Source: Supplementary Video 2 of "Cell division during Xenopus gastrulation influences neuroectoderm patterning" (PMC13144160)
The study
The authors ask what part cell division plays in shaping the neural plate and dorsal mesoderm of Xenopus laevis embryos, using division-blocking drugs, in situ hybridization and live imaging.

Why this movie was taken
To follow individual nuclei in the dorsal non-involuting marginal zone (ectoderm) of a whole, untreated transgenic embryo (CMV:hist2h2be-GFP; CMV:mRFP). White signal is histone H2B-GFP, which marks chromatin. Light-sheet microscope, 20x objective, planes 3 µm apart; several heights of the ectoderm are captured but not the deep layers. Single view, animal pole up, vegetal pole down, from stage 10.5 to stage 15. One frame every 3 min for about 10 h (200 frames). No printed clock or scale bar.

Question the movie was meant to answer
Do cell divisions in this region show any pattern in space, time or orientation, and how do the cells move?

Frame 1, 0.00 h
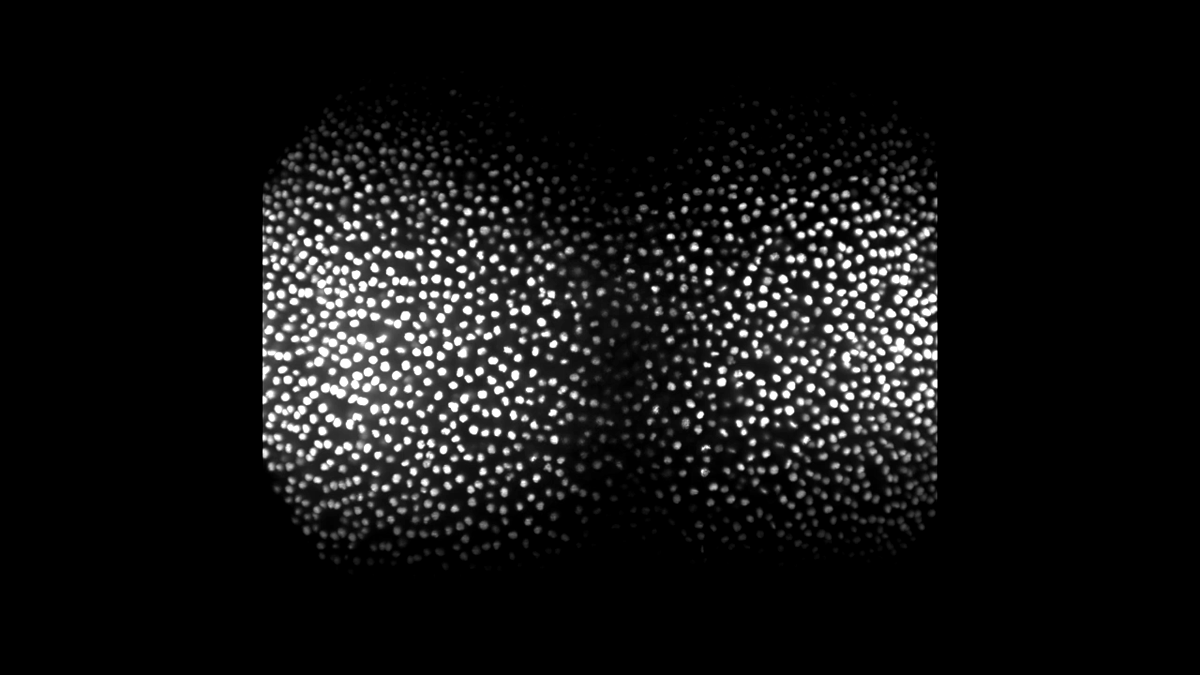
The dorsal ectoderm of this gastrula, if the clip is matched correctly, is the non-involuting marginal zone: the sheet that stays outside while the mesoderm rolls in at the blastopore lip, vegetal to this view. It consists of a superficial epithelium over deeper ectodermal cells, and fate maps assign much of it to the posterior neural plate. In other work, its deep cells intercalate toward the midline, narrowing and lengthening the tissue, while the surface spreads vegetally. Division could contribute by adding cells, by placing daughters along a particular axis, or by loosening neighbours so that they can rearrange. The experiment tests whether mitoses are patterned in place, time or orientation as the cells move.

At stage 10.5 the ectoderm is a broad, fairly evenly spaced field of nuclei, with no visible midline furrow or elongated array. H2B-GFP shows most cells in interphase, with rounded, sometimes lobed nuclei; a scattered few have compact bars or ragged clumps of chromatin, probably mitotic and some resembling metaphase plates. Cycling is therefore probably asynchronous, as expected after the midblastula transition, though one frame cannot establish a rate or preferred axis. The dim central band probably reflects uneven illumination or depth, so it is not evidence of fewer cells there.

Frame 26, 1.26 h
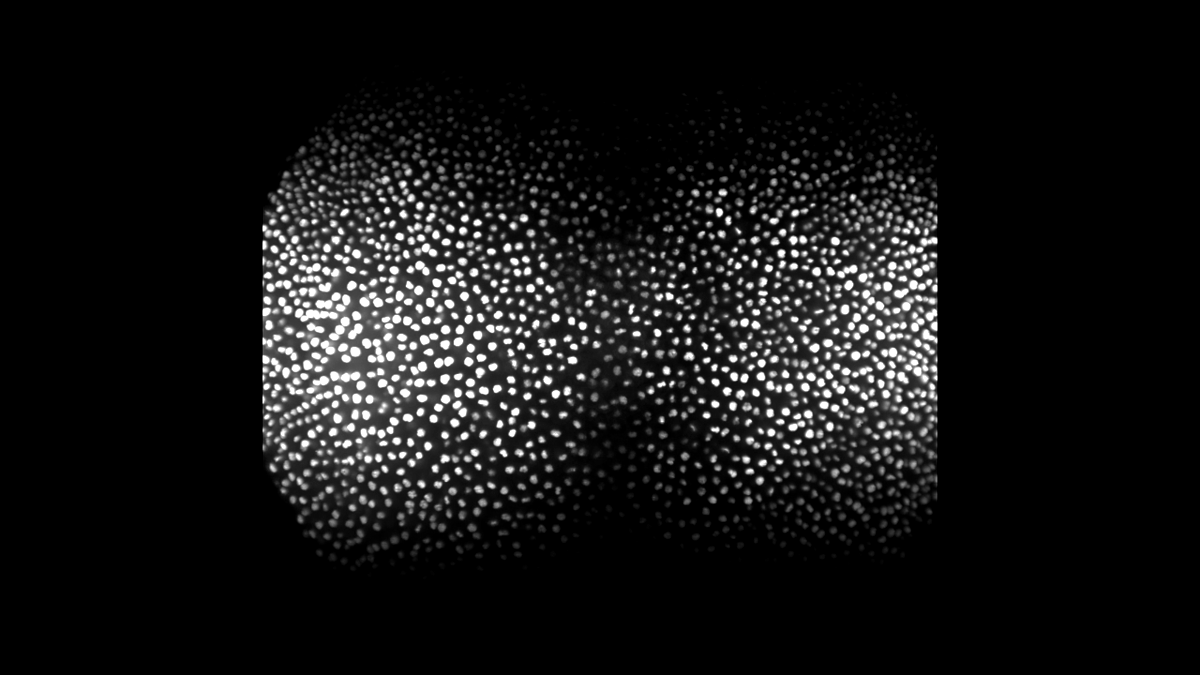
The dorsal ectoderm moves vegetally as a coherent sheet and lengthens along the animal-vegetal axis. Neighbours travel together, but vegetal cells move faster than animal ones, so the sheet stretches by roughly 5–10% per hour with almost no change in width. This fits epiboly and early extension toward the blastopore, as known from other work. A slow roll of the whole embryo could add to the shared drift, but it would not readily produce the stretch. No nuclei converge on a midline, so any intercalation that narrows the tissue is either still weak or deeper than these planes.

Cells are also multiplying. In patches followed with their neighbours, visible nuclei increase by about 20–40%, and a few cells pass from a compact chromatin bar to two separating daughters within two or three frames. Deeper cells moving outward, as in the radial intercalation of amphibian epiboly (PMC4865533), could add to the count. The divisions show no wave and are too few to reveal an axis, consistent with asynchronous cycling. One cluster beside the dim central band stays clumped longer than a mitosis should, so some ragged nuclei may be lobed interphase or overlapping nuclei.

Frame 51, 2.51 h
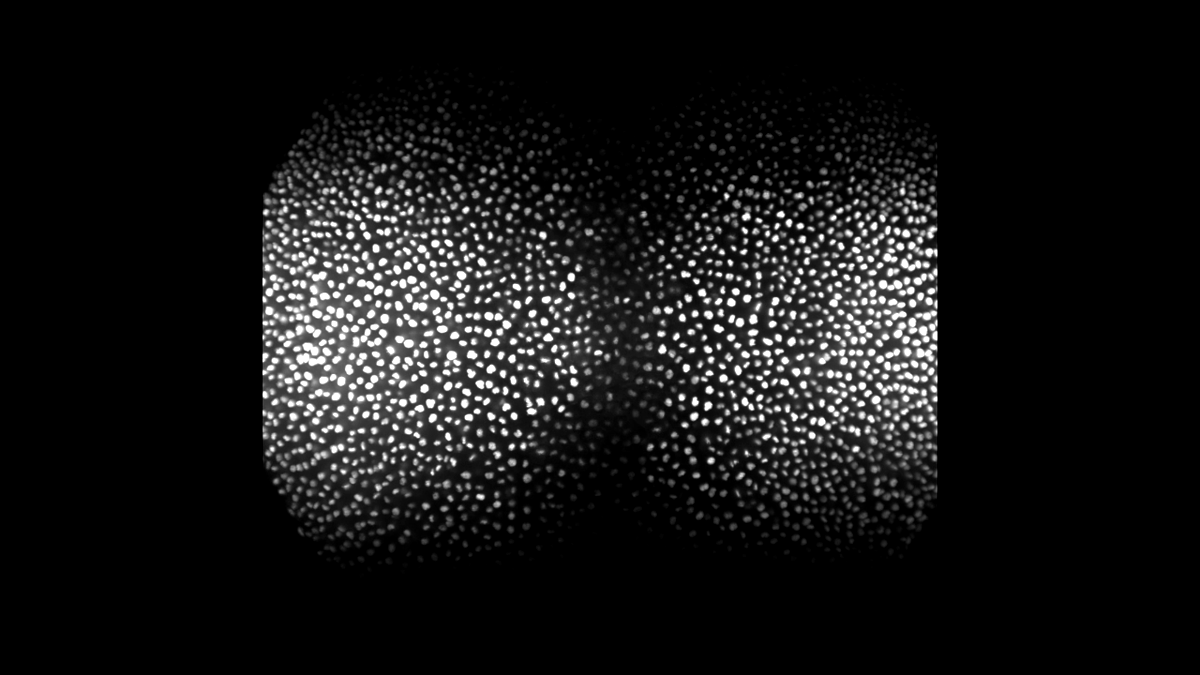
The dorsal ectoderm keeps dividing while it spreads. In patches followed with their neighbours, visible nuclei increase by roughly 7–21%. Nuclei near the dim central band become smaller, while large nuclei persist more laterally on one flank. Gastrula cells gain little volume between divisions, so each round yields smaller cells with smaller nuclei. This strengthens division as one cause of the earlier crowding, although deeper cells intercalating outward or coming into focus could add to it.

Individual divisions can be followed: at least nine cells go from a compact plate to two separating daughters within 3–6 min. They are scattered across both flanks, with no tissue-wide wave, and their axes run in all directions. Neighbours may be loosely in phase, but so few events show this only weakly.

The sheet's vegetal drift is fastest near 1.8 h and has almost stopped by 2.5 h. It still lengthens by about 10% per hour without narrowing, so the tissue gains surface as epiboly would require, still without convergence on a midline.

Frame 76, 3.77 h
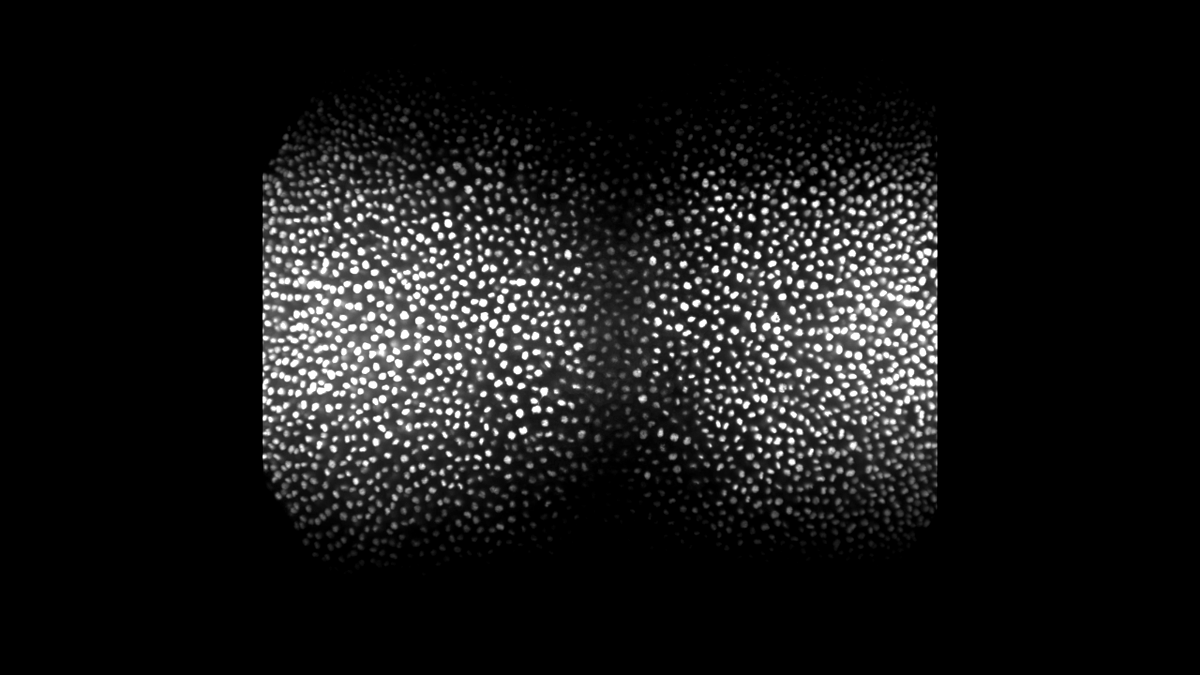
The dorsal ectoderm has reversed direction and now moves animalward. The central tissue and one flank turn at about 2.5–2.6 h, and the other flank follows at about 3.1 h, with its most vegetal cells drifting vegetally longest. Epiboly alone would not carry cells animalward, so a slow, slightly tilted roll of the whole embryo is the likeliest cause, perhaps as the internal cavities rearrange. Both flanks also drift sideways together, as in a roll and unlike convergence.

The sheet still lengthens along the animal-vegetal axis by about 8–14% per hour without narrowing. Neighbours stay together, so stretching without extensive mixing accounts for the motion. Rows near the lateral edges may partly reflect foreshortening on the curved embryo.

Cell number keeps rising: visible nuclei in followed patches increase by roughly 7–25% on both flanks and along the centre. Clear plate-to-daughter divisions occur singly on both sides, with no shared axis. Nuclei stay larger on the flank that turned later, but since numbers grow on both sides, this is weak evidence that the flanks divide out of step.

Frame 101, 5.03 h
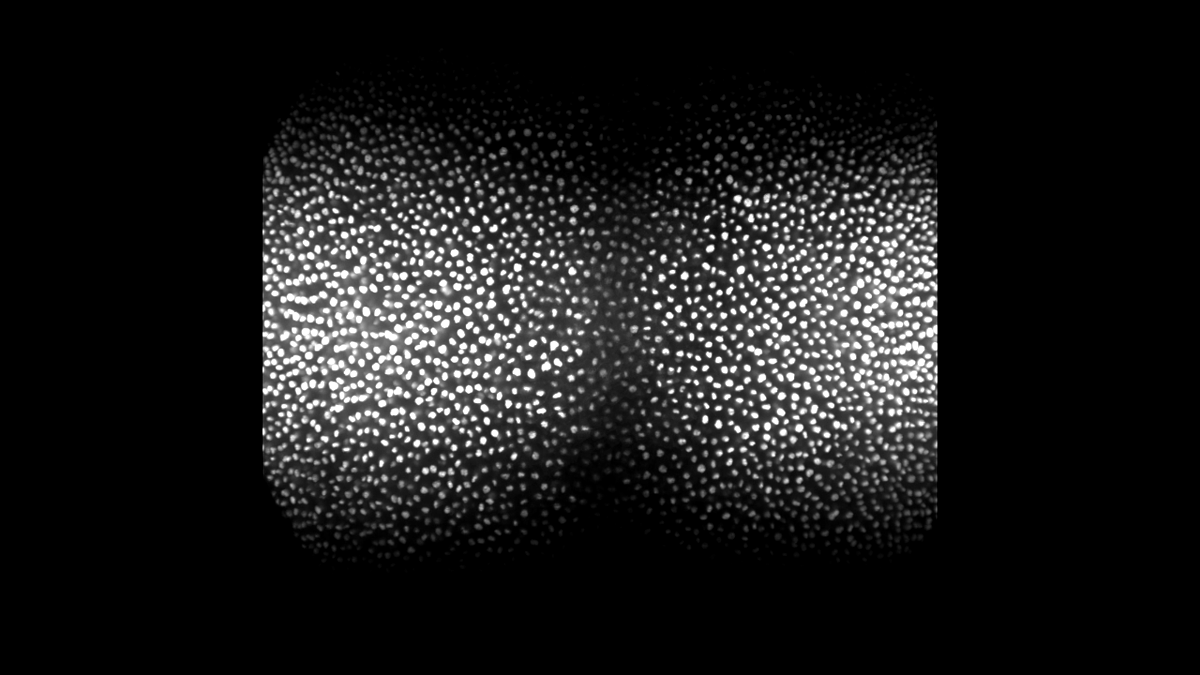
The dorsal ectoderm moves steadily animalward, central cells covering about a tenth of the imaged height in this interval. Both flanks and the centre also slide sideways in the same direction at nearly the same speed. A recognizable cluster of large nuclei therefore approaches the dim central band without any tissue narrowing: its approach reflects a sideways roll of the embryo, with no matching approach from the opposite flank. Any intercalation toward the midline is still too weak to narrow this layer.

The sheet does keep lengthening along the animal-vegetal axis, by about 7–16% per hour, most on the flank with the cluster. Length without narrowing means a larger surface, as expected from spreading and thinning, with new cells helping to cover it.

Divisions are most often seen clearly here, at least 21 plates resolving into daughters, including a loose group at 3.9–4.4 h. They lie on both flanks and at many angles. Visible nuclei in followed patches rise by about a fifth, so proliferation continues across the sheet instead of only on a flank that is catching up.

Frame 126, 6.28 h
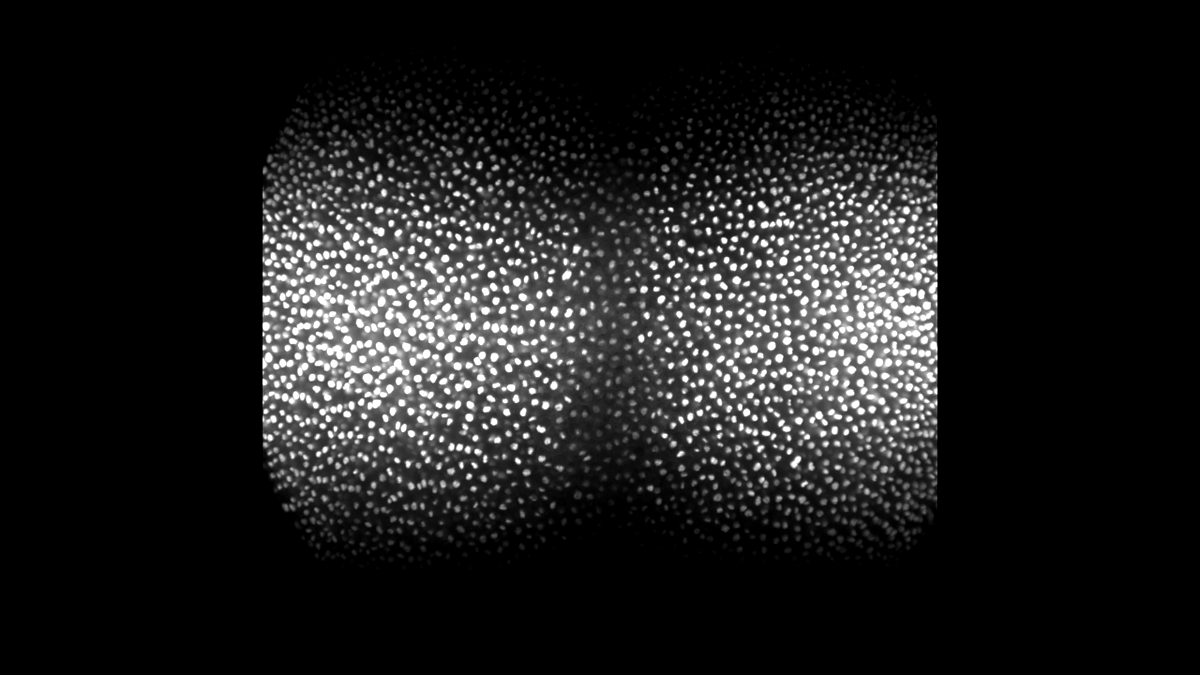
The dorsal ectoderm begins convergent extension. Until about 5.8 h both flanks drift sideways together and the sheet narrows by only 2–4% per hour, mostly in its vegetal part. Around 6.0–6.2 h the flanks start to move toward each other, and narrowing jumps to about 14% per hour while the tissue lengthens by about 7–23% per hour. A rigid roll would carry both flanks the same way, so opposite motion with lengthening shows real convergence. It is strongest vegetally, toward the prospective posterior; in other work, convergent extension of the Xenopus neural plate is confined to its posterior part (PMC9340557).

The shared animalward motion also speeds up sharply near 6.0 h, to its fastest of the movie by about 6.3 h. The other filmed sides move vegetally in these hours, as a roll of the whole embryo would require if they come from the same embryo. Extension may add to this motion.

Division continues, with at least 13 clear plate-to-daughter events. Visible nuclei rise most on one flank and hardly change near the centre. Daughters separate along the animal-vegetal axis somewhat more often than across it, but the sample is small.

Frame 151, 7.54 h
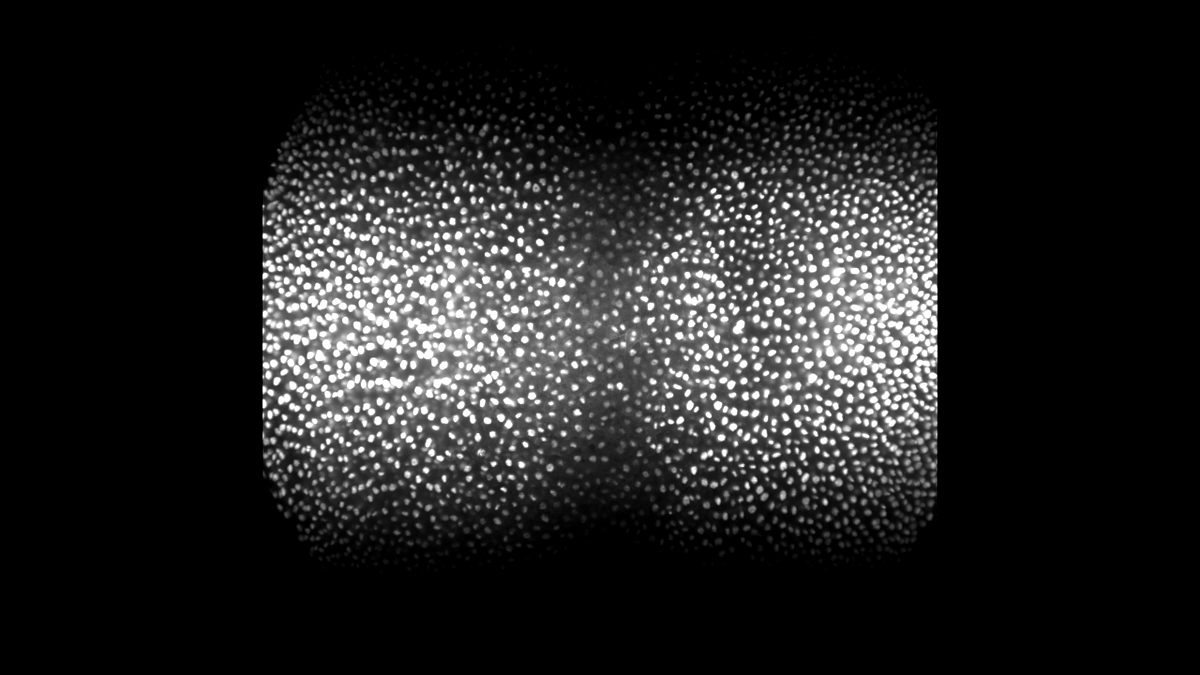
The dorsal ectoderm converges from both flanks and extends. Cells on the two sides move toward each other throughout, and the central third of the tissue narrows by about 20% per hour while it lengthens by about 25% per hour. Lateral cells beyond it are carried inward with little change in their own width, so the narrowing is concentrated in the prospective neural plate. Surface area is therefore roughly conserved in the centre, as expected when cells exchange neighbours and intercalate mediolaterally; those exchanges are not resolved in these planes. In the films of the other sides, the ectoderm widens over the same hours, as if pulled toward the dorsal side.

The tissue is also carried animalward by more than a third of the imaged height, probably because the whole embryo turns, and new vegetal tissue enters view. The bright compact clump on one flank travels with its neighbours and looks much the same for over an hour, so it is probably overlapping or abnormal nuclei.

Visible nuclei in followed patches still increase by about 15–20%. A few divisions are clear, with no tissue-wide round. No neural groove or fold is evident.

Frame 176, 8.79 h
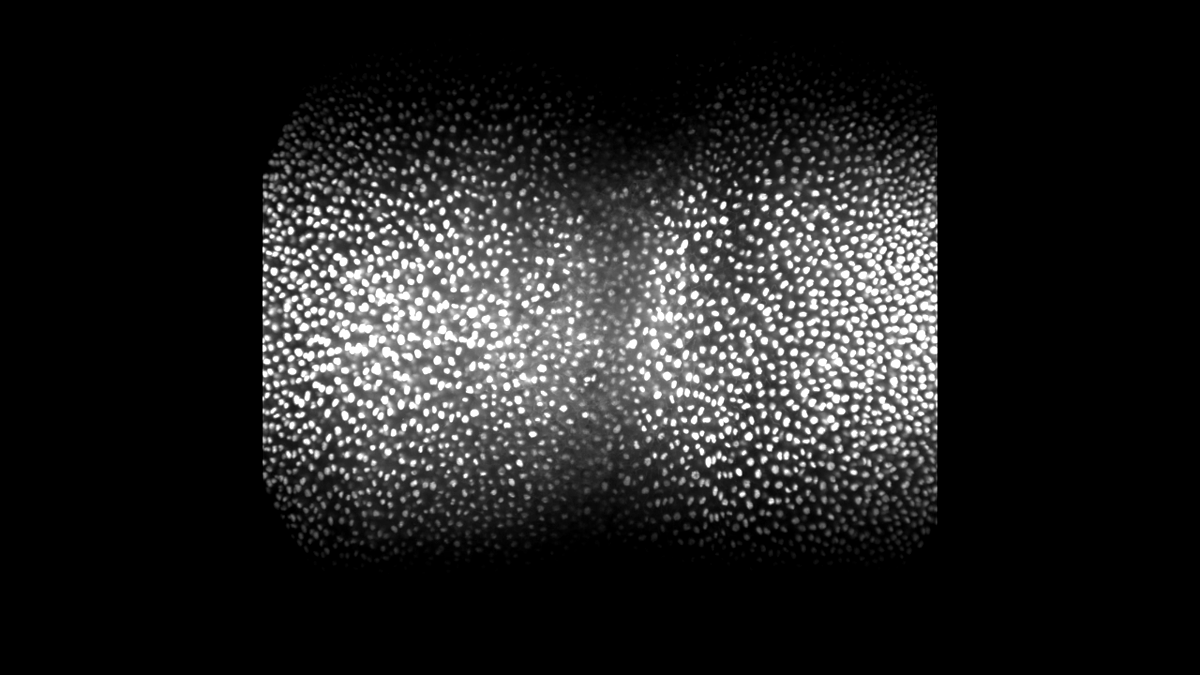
The dorsal ectoderm narrows faster around the midline. The two flanks approach each other at nearly equal speeds, and the strip between them narrows by about 30–35% per hour while it lengthens by about 18% per hour. Lengthening no longer makes up for narrowing, so the midline strip begins to lose surface; cells may be thickening, or their apical faces shrinking, but nothing here separates these. The bright nuclear clump on one flank is part of this shared inward movement.

The animalward motion fades, to well under half its earlier speed in the centre, and one flank has almost stopped by 8.8 h. The roll is therefore subsiding while convergence accelerates, so the two do not share one cause.

On one flank, nuclei beside the dim band become packed into a narrow, animal-vegetal strip, while those just lateral stay more spread. Visible nuclei in followed patches no longer increase and only a few divisions are clear. Movement can therefore account for the denser strip, although overlapping deeper nuclei could add to it and mitoses are harder to pick out in crowded tissue.

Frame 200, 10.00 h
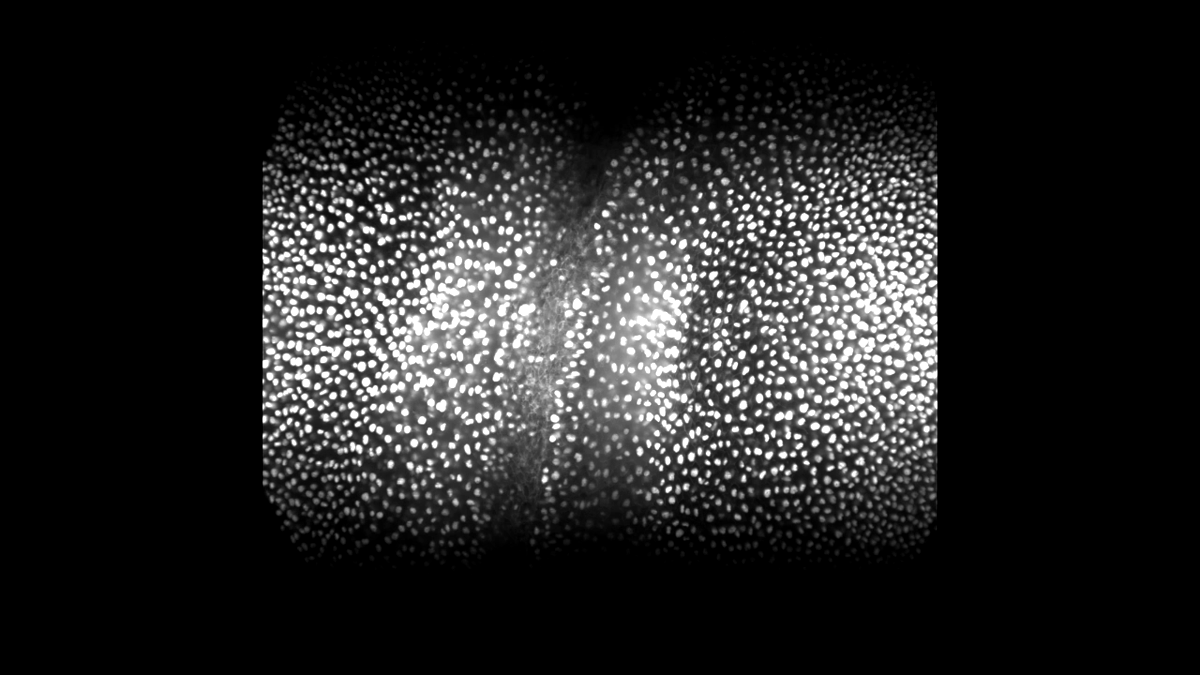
The dorsal ectoderm is shaping the neural plate, folding at its border and sinking along its midline. Both flanks move inward at similar speeds, and narrowing is now concentrated in a strip at the midline, at about 60% per hour. A patch of tissue straddling the midline loses about a third of its width between 8.9 and 10.0 h, lengthens by about a quarter and ends with roughly half its surface. Lateral tissue hardly changes in area, so the plate narrows while the flanks are carried in. The midline itself drifts toward one flank, which makes the opposite border appear to move farther.

The packed strip becomes a sharp-edged rim by about 9.4–9.6 h and is probably an early neural fold, where sloping tissue also makes nuclei overlap.

From about 9.6 h, a nucleus-poor line with faint cell outlines emerges at the midline, running into a dark crease animally. Visible nuclei in the midline patch fall by more than half although the tissue is converging, so nuclei probably leave the imaged planes as the groove forms. Apical constriction, known to act in Xenopus neural tube closure (PMC9340557), would shrink the surface in this way. Crowding hides most mitoses here, so a contribution from division cannot be judged.

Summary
The dorsal ectoderm of this embryo first spreads while it divides, then converges, extends and bends into a neural plate. Only this view, unlike the films of the other sides, forms a groove, which supports the dorsal match. The sheet drifts vegetally until about 2.5 h, then turns animalward (one flank at about 3.1 h), probably because the whole embryo rolls; this motion is fastest near 6.3 h. Over 0–6 h the tissue lengthens by roughly 5–20% per hour with almost no narrowing, and visible nuclei in followed patches about double, by division and perhaps by deep cells moving outward. Near 6.0 h both flanks begin moving toward each other. The central tissue then narrows by about 20% per hour at 6.3–7.5 h, 30–35% at 7.5–8.8 h and about 60% in a strip at the midline at 8.8–10 h. The number of visible nuclei levels off after about 7.5 h. By 9.4–10 h a rim, probably an early fold, and a nucleus-poor midline appear. Neighbour exchange and deep-cell intercalation, known from other work, probably drive the narrowing but were not resolved.

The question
Partly answered. Cell divisions can be followed from chromatin plate to daughters, and 67 clear ones are spread over both flanks from the start to about 8.8 h, with no tissue-wide wave. In patches followed for 6 h, cell number rises steadily and broadly in parallel on both sides. Divisions within about six cell widths and 12–30 min of each other are somewhat commoner than chance, so local synchrony is possible but weak. Axes point in all directions, with a slight lean toward the animal-vegetal axis (mean 36° from it, against 45° for random); in tracked Xenopus neural plates divisions were equally frequent in anterior and posterior regions and had mean angles of 48–49° (PMC9340557). Many divisions were missed, especially in bright and crowded tissue, so these are not rates. Cells move as a coherent sheet: vegetally, then animalward by probable roll, then medially from both flanks. The strongest convergence comes as cell number levels off, so visible proliferation and narrowing do not rise together; an untreated embryo cannot show whether division is required.

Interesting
First, convergence starts abruptly, narrowing increasing several-fold within about half an hour near 6.0 h, and strongest vegetally. A posterior switch in polarized intercalation could do this, but the roll speeds up at the same time, so a release of mechanical restraint is also possible. Sure of the timing, unsure of the cause; membrane imaging of neighbour exchanges in several embryos would distinguish these.

Second, a midline patch loses about half its surface and more than half its visible nuclei between 8.9 and 10 h. Nuclei may move basally as cells constrict apically and deepen the groove, but pigment or tilted tissue could hide them. Fairly sure of the pattern, unsure of the cause; optical cross-sections with membrane and myosin markers, ideally in albino embryos, would test it.

Third, the slight animal-vegetal lean of divisions is absent from the films of the other sides (mean 47–49°). Spindles might follow tissue stretch on the dorsal side, but one embryo and a partial sample make this low confidence. Tracking every division in several embryos, with local stretch measured alongside, would decide.

